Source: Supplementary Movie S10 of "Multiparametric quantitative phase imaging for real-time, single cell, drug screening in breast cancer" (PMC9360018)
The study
The authors use quantitative phase imaging, a label-free method that converts the phase shift of transmitted light into cell mass, to follow individual cultured breast cancer cells or small clusters exposed to different drugs.

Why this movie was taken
It follows an individual MDA-MB-231 cell (human breast cancer line) in 20 µM docetaxel, a microtubule inhibitor and the highest dose tested. Drug was added 3 h before imaging began. There is no stain: colour shows mass per area, from dark blue (0) through pale blue, yellow and red to dark red (about 1.3 pg/µm²). The red outline appears to be the automatically segmented boundary of the tracked cell, as in the paper's figures; what its colour means here is not stated. Single panel, 10× objective, differential phase contrast microscope inside an incubator. Positions were imaged every 20 min; the printed clock runs from 00 h to 72 h of imaging. Scale bar 20 µm.

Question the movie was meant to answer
What happens to the mass, size and shape of this cell over three days in the drug?

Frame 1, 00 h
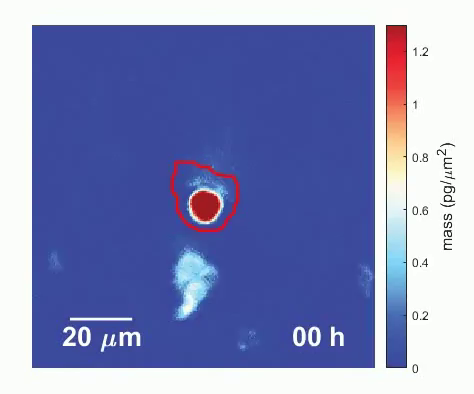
The tracked cell is a single MDA-MB-231 cell, a mesenchymal-like breast cancer line that normally spreads, crawls, gains mass through biosynthesis and divides. Its microtubules organise transport and polarity during interphase, then rebuild into a spindle for mitosis, when the cell rounds up. Docetaxel binds β-tubulin and over-stabilises microtubules. In other work on this line it stalls cells in mitosis, after which they die or slip out undivided, often with several nuclei (PMC6962214). The experiment asks which course this cell takes, using dry mass, area and shape as readouts.

After 3 h in drug, the cell is compact and nearly spherical, about 11–12 µm across, with its mass piled above 1.3 pg/µm², where the scale saturates and hides internal detail. The rounding could suggest mitotic arrest, but the size argues against it: the untreated MDA-MB-231 cell filmed in the same study rounds to about 18 µm for mitosis, and its newborn daughters are 12–14 µm. A recently divided, poorly attached or contracted interphase cell fits better; paclitaxel rounds and blebs MDA-MB-231 cells within minutes by freeing GEF-H1, which activates RhoA (PMC13751295). No chromosomes can be resolved. Faint material on one side may be a thin lamella or retraction remnants. Nearby, an untracked body of irregular outline, mostly around 0.4 pg/µm², is probably a flat, spread cell or cell remnant.

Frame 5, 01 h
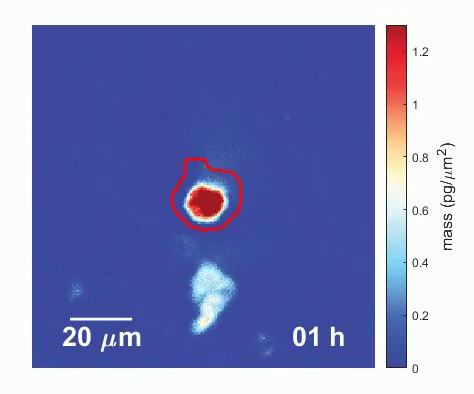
The tracked cell stays rounded but relaxes slightly, widening from about 11 to 12–13 µm, with a less even outline and a rim that dips below the saturated centre on one side. This is probably a small redistribution of cytoplasm, through minor swelling, cortical relaxation or weak blebbing, rather than respreading. The neighbour's edges also look softer, so slight defocus may account for part of it. Saturation at the centre prevents reading any mass gain.

The cell has also shifted about 6 µm relative to its neighbour and some of the nearby debris, widening the gap between them. The faint material beside it is mostly gone, so it may have been pulled in, overrun or detached. With no obvious leading lamella, weak crawling cannot be told from passive movement of a loosely attached cell.

There is no cleavage furrow or sustained flattening, so mitotic arrest remains possible but unproven. The neighbour keeps its outline, showing little sign of active protrusion.

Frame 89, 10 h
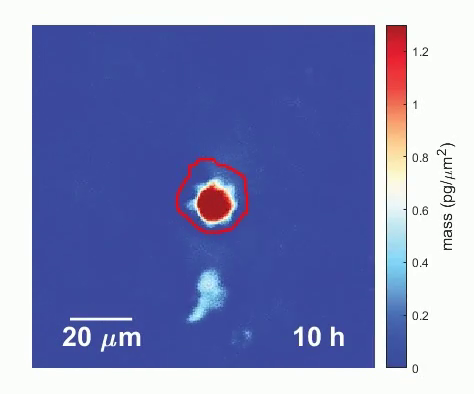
The tracked cell holds its rounded form for nine more hours without a lasting furrow or respreading, far longer than an ordinary mitosis of roughly an hour. Duration alone would suggest prolonged mitotic arrest, 13 h into docetaxel, but the cell is still only about 13–15 µm across to its rim, well short of the 18 µm of a mitotic cell in the study's untreated movie. A contracted, weakly attached interphase cell is therefore likelier, though a dying one could look the same. Its width rises and falls by 1–2 µm from image to image and by 10 h matches or slightly exceeds that at 01 h. The core remains saturated, so mass change stays unreadable.

The cortex is still restless. Small, low-mass projections appear at changing sites around the rim, first singly and now on several sides. They are probably actomyosin-driven blebs or short actin protrusions, suggesting the cell is still active; blebbing alone would not establish apoptosis.

The neighbour shrinks steadily from about 24 to 18–19 µm long, and its denser tail fades from roughly 0.6–0.7 to below 0.5 pg/µm². This favours a degenerating cell or remnant losing material over a healthy spread cell, though a docetaxel effect cannot be assigned.

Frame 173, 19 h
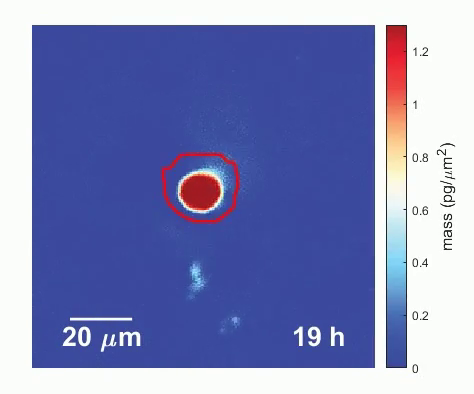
The tracked cell trades scattered surface projections for a protrusion on one flank, showing that its cortex is still reorganising 22 h into docetaxel. By about 13 h the rim has smoothed, after a denser bulge at 12 h. A thin sheet (roughly 0.2–0.4 pg/µm²) then persists on one side, shifts along that flank, reaches several micrometres by 18 h, and is faint by 19 h. This is probably a weak, actin-driven lamella, though a spread-out bleb is possible. Microtubule over-stabilisation may prevent it from maturing, and the cell makes no clear net movement relative to nearby debris.

The saturated core has widened from about 11 to 13 µm along one axis since around 13–15 h. Growth, swelling or slight flattening could explain this. Such behaviour argues against a steadily shrinking cell and somewhat weakens the case for continuous mitotic arrest; slippage into an interphase-like state is possible, but nuclei are unresolved.

The neighbour keeps shrinking and fading, to about 12 µm long, supporting a degenerating remnant.

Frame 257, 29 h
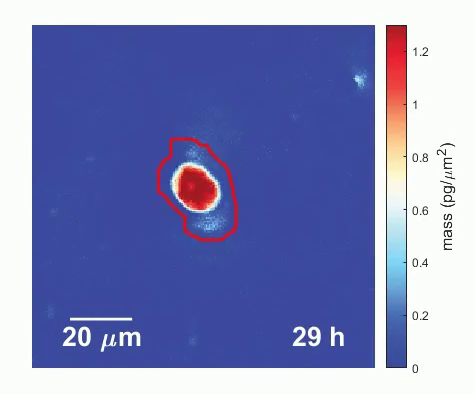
The tracked cell begins to alternate between partial spreading and rounding, behaviour more like interphase than continuous mitotic arrest. It stays compact at 21 h, extends several short projections at 22 h, then widens at 23–24 h. By 26 h it is elongated to about 20 by 15 µm, with a thin lamella at one end and a small tail at the other, before re-rounding with blebs at 27 h. It is now oval again, with faint sheets at opposite ends along a different axis.

As it flattens, its interior dips below the scale's ceiling, and re-rounding restores saturation, so this mainly reflects redistribution rather than mass loss. The 26 h spreading also gives the first nearly unsaturated mass reading, about 210–235 pg, more than an 11–12 µm ball of ordinary cytoplasm would hold, which suggests growth. Mitotic slippage is possible, but nuclei remain unresolved.

The cell also shifts about 20 µm relative to several debris pieces that keep their spacing, mostly after 22 h. This favours actin-driven crawling, though passive displacement is possible. Stabilised microtubules probably hinder sustained polarity. No division is visible, and the neighbour has faded to a trace.

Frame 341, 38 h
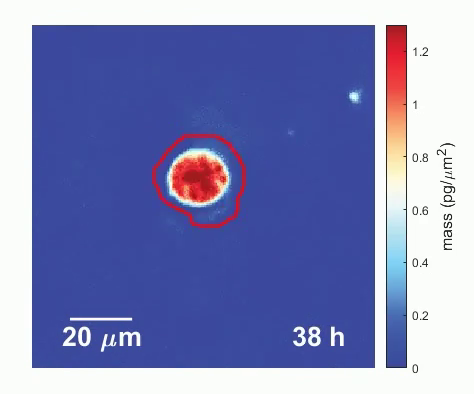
The cell keeps alternating between compact and looser states rather than staying rounded, then loosens more fully by 38 h, 41 h into docetaxel. Its interior drops below saturation briefly around 30–32 h, is mostly saturated again from 33 to 36 h, opens at 37 h, tightens, and opens again at 38 h. Between compact and open states the body goes from about 16 to 19–20 µm while staying nearly circular, so area rises by roughly half in 20–40 min as the density falls to a mottled 0.8–1.2 pg/µm². Thinning of the same mass, by flattening or swelling, explains such quick changes. The patchiness may reflect organelles, vacuoles or multiple nuclei after slippage, but the image cannot identify them.

The slower trend is growth: the open state at 38 h holds about 285–300 pg, roughly a third more than the comparable reading at 26 h, and nears the 310 pg at which the study's untreated cell divides.

The cell keeps a weak sheet on one flank, nearly lost at 33 h and stronger by 36 h, and shifts about 6–8 µm relative to debris from 33 h. This supports feeble actin-driven crawling, though passive drift remains possible. By 38 h only faint material lies on the opposite flank, so polarity again fails to last. No rupture or furrow appears.

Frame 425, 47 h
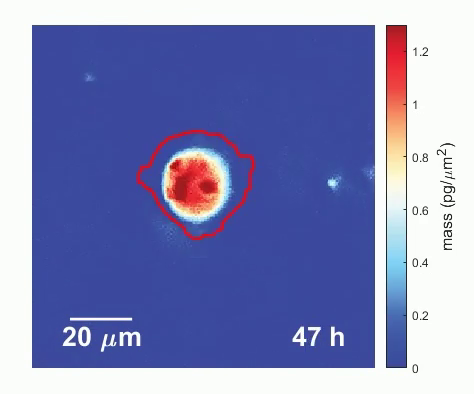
The cell now swings between contracted and spread states within 20–40 min while crawling faster, which makes a live, interphase-like cell more likely than one held in mitosis. Saturated states recur at 39–41, 42, 44–45 and 46 h, with broad, mottled states between them; the widest by 47 h measures about 22 by 24 µm. Each time the interior falls below the scale's ceiling as the cell widens, so redistribution or swelling explains the swings.

Beneath them the cell keeps gaining mass. The broad states hold about 340–360 pg by 46–47 h, some 20–25% above 38 h, and the cell has passed the roughly 310 pg of the study's untreated mitotic cell without dividing.

At 43 h a low-mass sheet extends on the side toward which the cell is travelling. Net displacement is about 26 µm relative to several debris pieces that keep their spacing, mostly after 41 h and along a turning path. This strengthens the case for actin-driven crawling, with stabilised microtubules probably limiting persistence.

Dense foci a few micrometres across stand out whenever the cell thins, from about 43 h. They could be nucleoli, lipid-rich bodies or micronuclei after slippage, but early chromatin condensation is not excluded. No furrow or rupture appears.

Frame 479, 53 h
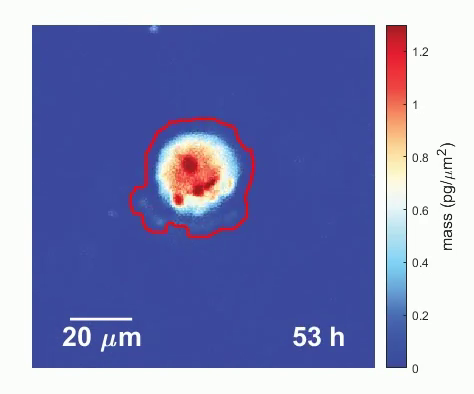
The cell contracts and then spreads wider than at any earlier point viewed, so 56 h into docetaxel it still drives cortical and adhesive cycles. It tightens and saturates most strongly at 48 h and partly again at 49 h, turns oval at 50 h, becomes pear-shaped at 51 h, then broadens through 52–53 h to about 26–27 µm. Area rises about 30% over 47 h while much of the interior falls to 0.8–1.0 pg/µm², so thinning again explains the drop in density. With little saturation left, area times density gives some 400 pg, more than an 11 µm ball of ordinary cytoplasm would hold and above 47 h too. That supports continuing growth without division.

A thin sheet appears on one flank at 49–50 h, and the cell later shifts that way, part of a turning path of roughly 24 µm relative to debris. This fits weakly polarised, actin-driven crawling.

Distinct foci stay above the ceiling as the cytoplasm thins, favouring truly dense bodies, perhaps nucleoli, micronuclei or lipid. No furrow or rupture appears.

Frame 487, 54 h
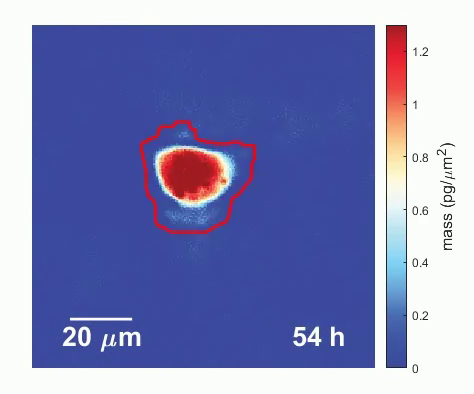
The cell contracts again within the hour, quickly and unevenly. It first keeps its area while its outline is drawn out obliquely, then tightens in the second half, shrinking from about 27 µm across to roughly 25 by 19 µm. One flank pulls almost straight while the opposite side stays curved. Actomyosin tension against remaining adhesions probably explains this better than mitotic rounding, which would tend toward a sphere, although early apoptotic contraction is possible.

The interior climbs in step from about 0.8–1.0 pg/µm² to above 1.3 as projected area falls by about a quarter to a third, so the same mass is being piled higher; no gain or loss is shown.

The dense foci keep much of their relative arrangement until saturation hides them, so they are lasting bodies inside the cell, still unidentified. Faint material beside the curved flank may be a thin sheet or retraction remnant, but it is only slightly above a speckled background. No furrow, fragmentation or rupture appears.

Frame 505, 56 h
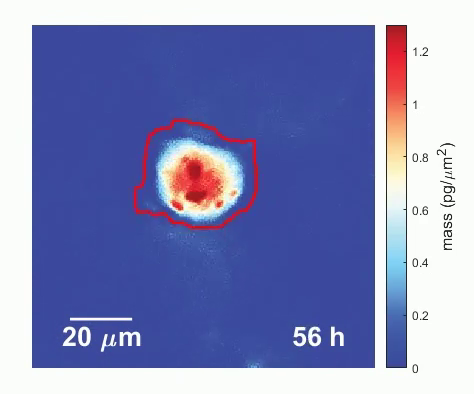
The contraction reverses within about an hour, so the cell is still cycling between tightening and spreading 59 h into docetaxel; this weakens the early-apoptosis reading of 54 h. It rounds out by 55 h, draws one flank nearly straight around 56 h, then relaxes again to about 27–28 µm. Intermittent actomyosin pull against adhesions that hold and then yield would probably explain this.

Projected area rises by roughly half since 54 h as the interior falls from saturation to about 0.8–1.1 pg/µm², with a paler rim. Area times density again gives a little over 400 pg, so the mass estimate from 53 h holds, with no clear gain or loss.

The dense bodies return in a similar arrangement: two larger ones near the middle and smaller ones near one margin. The lower large body nearly disappears during the straightening, then recovers, so it probably shifts or changes height. Nucleoli in an enlarged nucleus, with lipid or micronuclei outside, are plausible guesses. No furrow or rupture appears.

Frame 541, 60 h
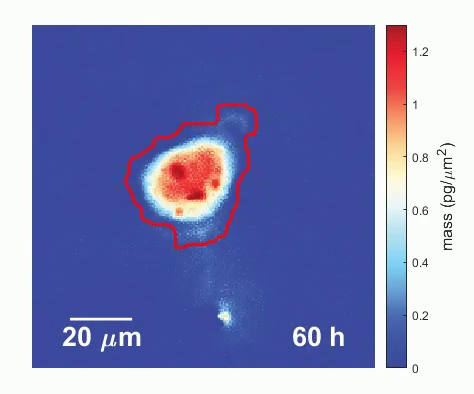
The cell turns from deep contract-and-spread cycles to steadier crawling, 63 h into docetaxel. It moves about 17 µm in four hours relative to a particle on one side, and a second piece of debris keeps its spacing from that particle, so this is real displacement. A faint sheet on the flank facing the direction of travel, clear at 57 h, weaker around 58–59 h and back at 60 h, fits an actin-driven front. The straighter course suggests polarity can last for hours despite drug-stabilised microtubules.

After one last tightening at 57 h its body stays broad at roughly 27–32 µm, thinning to about 0.8–0.9 pg/µm² as it elongates near 60 h, then tightening to about 1.0. Area and density change in opposite directions from one image to the next, yet their product drifts from about 430 toward 465 pg, a small rise in keeping with slow growth.

The two large bodies persist, and the line joining them swings by about 30–40°, probably through turning of the nucleus or whole cell. Smaller marginal bodies fade and return, probably by changing height or focus. No furrow or rupture appears.

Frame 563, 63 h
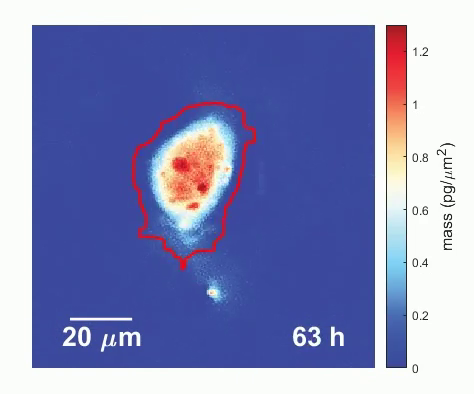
The cell lengthens into a polarised, crawling-like form, which again fits interphase activity rather than mitotic arrest 66 h into docetaxel. A taper toward the nearby particle appears late in hour 61, softens by 62 h, then returns by 63 h as a pale tip merging into thin material on the flank that carried the sheet at 60 h. The body now measures roughly 36–38 by 25 µm. An actin-driven front pulling the cytoplasm is likely, though the tip could be a stretched adhesion. The cell closes on the particle by about 7 µm, slower than before, and this single reference may itself drift.

The interior falls from about 1.0–1.1 to 0.9 pg/µm² while area rises by a sixth or more, so thinning more than covers the drop. Area times density reaches about 500 pg; the rise since 60 h is no larger than the scatter between images, but it continues the upward drift.

The two large bodies stay about 10 µm apart, while a smaller one reaches the thin rim. That position makes lipid or another cytoplasmic body likelier than a nucleolus for the small one. No furrow or rupture appears.

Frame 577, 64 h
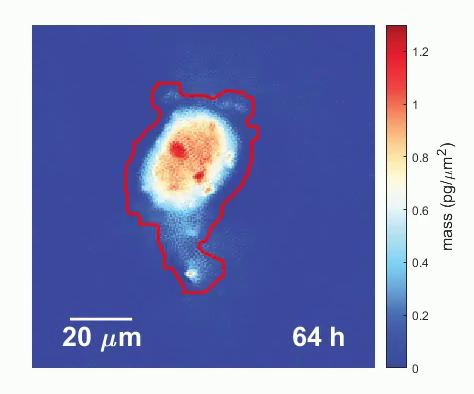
The cell takes back its tapered end while keeping thin material between itself and the particle, so its polarity loosens without being lost 67 h into docetaxel. The thick body pulls into a blunt oval of about 36 by 26 µm, but a sheet of roughly 0.2–0.3 pg/µm² extends from that flank to the particle. Actomyosin tension probably draws cytoplasm back from an adherent, actin-supported lamella, though a retraction tail could look similar.

The interior rises to about 1.0 pg/µm² partway through, then falls to 0.85–0.9 as the cell relaxes; the mass estimate rises and falls back with it, too fast for biosynthesis, so no real gain or loss is shown. The particle shifts about 6 µm sideways relative to the cell, in the same sense as over the previous hours, so the cell may simply be crawling on past it. If the sheet holds the particle, however, it is not a fixed reference.

The two large bodies stay 10–11 µm apart, while the small one appears to move several micrometres around the lower large one into the rim, supporting a mobile cytoplasmic body such as lipid.

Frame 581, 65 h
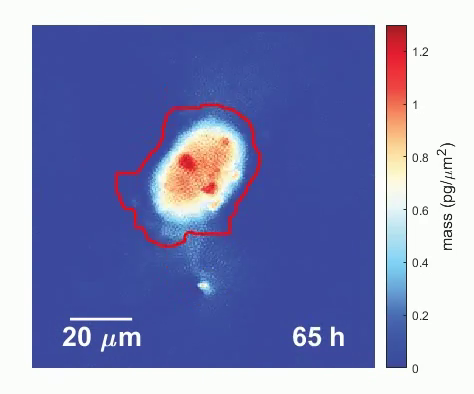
The cell thins and narrows its sheet within a single imaging step, while the thick body stays a blunt oval of about 36 by 25 µm, 68 h into docetaxel. The broad veil toward the particle becomes a faint strand of roughly 0.1–0.2 pg/µm², and the patches at the opposite end vanish. Actomyosin-driven withdrawal of weakly attached margins is probable, though a small focus change could also fade such thin material. The interior firms slightly, to about 0.9–0.95 pg/µm², with little change in area, so no mass change is shown.

The gap between cell and particle is almost unchanged, so the cell neither crawls toward it nor reels it in during this step. Both jump together by 4–5 µm only because the view is centred on the segmented outline, which now drops the strand and particle. For the same reason a fall in measured area or mass here would be partly artificial.

The two large bodies stay about 11 µm apart and the small ones keep their places, indicating an intact, stable interior. No furrow or rupture appears.

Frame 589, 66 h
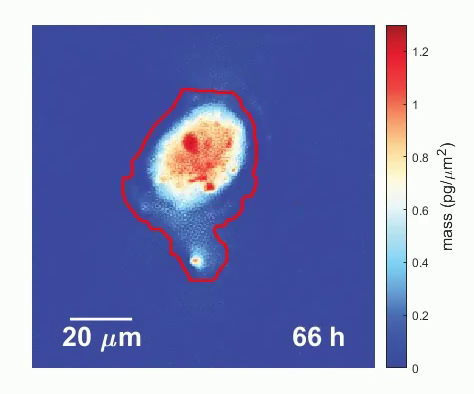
The cell regains a thin, anchored margin 69 h into docetaxel, so the withdrawal at 65 h was not lasting. The strand almost vanishes partway through, then a broad fan of roughly 0.2 pg/µm² reaches the particle again. Actin-driven re-extension is plausible, but the body dips from about 0.95 to 0.8–0.85 pg/µm² and recovers with little change in its area. That is too fast for biosynthesis, so height, focus or phase-recovery error may also have faded the sheet.

The gap to the particle narrows by about 3–4 µm, which fits tension along the sheet or weak crawling. The outline now takes in sheet and particle and the view recentres on it, so a late joint shift of cell and particle says nothing about movement, and measured area and mass would step up partly artificially.

The upper dense body persists, but the lower region becomes a streak plus a spot near the rim. Either the lower body moved outward, or the marginal body thickened beside it. No furrow or rupture appears.

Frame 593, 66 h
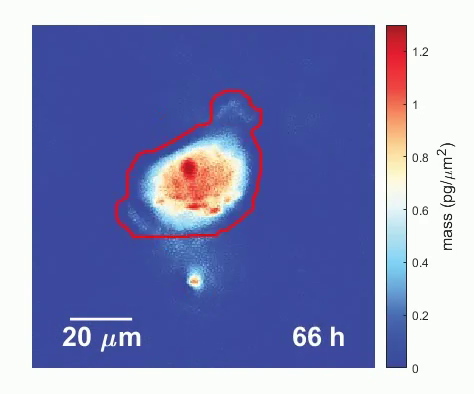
The cell reshapes modestly within one imaging step, 69 h into docetaxel, rather than continuing to build the fan seen just before. Its thick body shortens along the line toward the particle and widens across it, so the long axis turns by about 20° and a paler rim forms. Uneven actomyosin tension could do this as adhesions yield on some flanks and hold on others. The fan persists but fades, while faint patches of roughly 0.1–0.2 pg/µm² lie beyond two other flanks; these may be weak lamellae or retraction remnants.

The gap to the particle stays nearly unchanged, so there is no sign of crawling or reeling in. The outline now excludes fan and particle, and the view recentres accordingly; the large joint shift of cell and particle is therefore not biological, and any drop in measured area or mass is partly artificial.

The interior stays near 0.9 pg/µm². The streak keeps its 12–13 µm distance from the upper body while the marginal spot moves away from the streak. This favours the streak as the lower large body, with the spot separate and mobile. No furrow or rupture appears.

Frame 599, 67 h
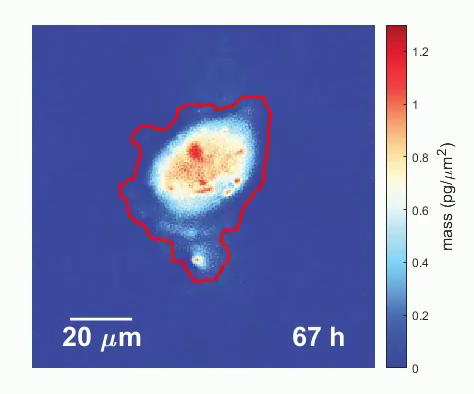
The cell remakes its thin margin without keeping a front, 70 h into docetaxel. It first draws a blunt taper toward the particle, with thin material thickening in front, then rounds that flank again, leaving a band of roughly 0.2–0.3 pg/µm² across the gap. Actin-driven extension followed by actomyosin retraction would fit, with the band a ruffled lamella edge or a retraction remnant. The patch on the opposite flank broadens, then mostly fades.

In the last step the interior falls from about 0.95 to 0.85 pg/µm² and the upper dense body dims too, yet the outer area of the thick body barely changes. Some mass may enter the sheet, but a focus or phase-recovery shift is likelier than real loss.

The outline takes in the particle again, which recentres the view and inflates measured area; the joint shift of cell and particle that follows is not movement, and no clear crawling is shown.

The two large bodies stay about 12 µm apart, while the marginal spots shift about 2 µm. A pale pocket beside them may be a vacuole, local thinning or artefact. No furrow or rupture appears.

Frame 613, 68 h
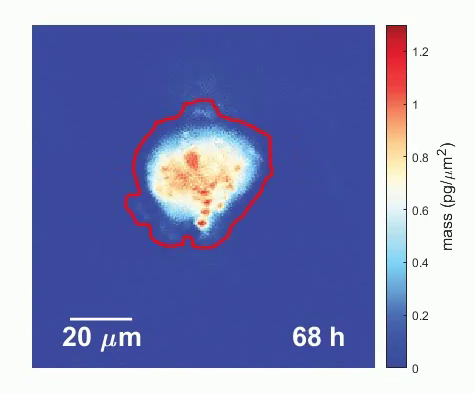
The cell takes back the sheet linking it to the particle, 71 h into docetaxel, ending with a rounder body and a dense spot at that margin. The gap narrows slowly at first, then closes within about one imaging step: the distance from the upper dense body to the particle falls from about 35 to 31 µm, then to about 21 µm if that spot is the particle. Actomyosin retraction reeling in an attached lamella is probable. The particle could instead have detached as an internal body reached the rim, and uptake is not shown.

The lower dense region spreads into several foci around the pale pocket, then into a chain toward the spot. This corrects the earlier reading of one lasting lower body: it is better explained as clustered cytoplasmic bodies, perhaps lipid droplets or lysosomes, pulled into line by the flow.

The interior fluctuates around 0.85–0.95 pg/µm², showing no clear mass change. No furrow or rupture appears.

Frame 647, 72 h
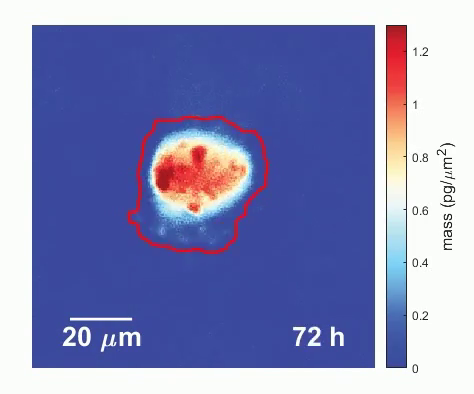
The cell neither divides nor breaks up, ending the movie intact 75 h into docetaxel. Its thick body changes little in area, from about 35 by 29 to 34 by 29 µm, with one end tapering in the last hour. The interior rises from about 0.8–0.85 to 1.0 pg/µm², by far more than the roughly 6% fall in area, so contraction alone does not account for it. The mass estimate climbs from about 515 to 590 pg; slow growth could contribute, but readings still differ by several per cent between successive images, so this late gain is uncertain.

The chain of dense foci breaks up by 69 h, and the particle is no longer seen outside the cell. A marginal spot on another flank persists and enlarges by 72 h into a saturated region of about 5 by 7 µm. Clustered vesicles or lipid, local thickening or engulfed debris would fit; early condensation is not excluded. The upper body stays, perhaps a nucleolus, while faint adherent patches remain.

Compared with some 400–430 pg at 53–56 h, the cell has clearly grown without visible division. Together with repeated spreading and crawling, this fits a large interphase-like cell; polyploidy and any earlier slippage remain unproven.

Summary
Docetaxel binds β-tubulin and over-stabilises microtubules; in other work on this line it stalls mitosis, leading to death or undivided exit (PMC6962214). Here the cell stayed rounded, about 11–14 µm across, for roughly 20 h, with restless surface projections and, from 13 h, a weak sheet. An untracked neighbouring body faded away by about 29 h. From 22 h the tracked cell alternated between looser and rounder states, increasingly widely and often within 20–40 min, until about 57 h, probably through changing actomyosin tension and adhesion. Its displacement relative to debris fits slow actin-driven crawling. It polarised around 60–63 h, then repeatedly extended and withdrew a thin sheet toward a particle until 68 h, and ended intact. No furrow or rupture was seen. The small early size argues against mitotic arrest at the start: the untreated cell in the same study rounds to about 18 µm and 310 pg for mitosis, and its daughters are 12–14 µm. A recently divided or contracted interphase cell fits better, and no mitosis or slippage was demonstrated.

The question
Mass, size and shape can all be followed. Size: the thick body widened from about 11–12 µm (00 h) to 19–20 µm (38 h), 27–28 µm (56 h) and roughly 34 by 29 µm (72 h), a five- to sevenfold rise in area that mostly levelled off after 63 h. Shape: round at first, then irregularly alternating between round, oval and tapered. Mass: it rose throughout most of the movie, about 210–235 pg at 26 h, 285–300 pg at 38 h, 400–430 pg at 53–56 h, 500 pg or more by 63 h, then roughly 500–600 pg to the end, doubling about every 30 h until 63 h. The starting mass is hidden by saturation but matches newborn untreated daughters of about 140–160 pg on the same kind of reading, so the overall gain is probably near fourfold. This one cell survived and grew; it is not representative of the population, and its nuclear state is unseen.

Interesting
First, the cell passed the mass at which the untreated cell divides at about 40 h and kept growing, so biosynthesis was uncoupled from division, perhaps with polyploidy. I am confident of growth, but not of its cause; one control cell is a weak reference. Unsaturated mass maps with FUCCI and H2B reporters would test cell-cycle state, slippage and nuclear number.

Second, it was rounded and blebbing for a day, then tightened and respread within an hour or two while area and density changed oppositely. In other work taxanes release GEF-H1 from microtubules and activate RhoA, and paclitaxel rounds and blebs MDA-MB-231 cells in interphase (PMC13751295); whether this acts here for days is a guess. Myosin and RhoA reporters, ROCK inhibition and vehicle controls would test it.

Third, dense bodies persisted from about 43 h, and one marginal region enlarged by 72 h. At 68 h the particle met the cell margin or left. Nucleoli, lipid, lysosomes, micronuclei or engulfed debris are possible; confidence in identity is low. DNA, lipid and lysosome dyes with labelled beads and confocal imaging would distinguish them.

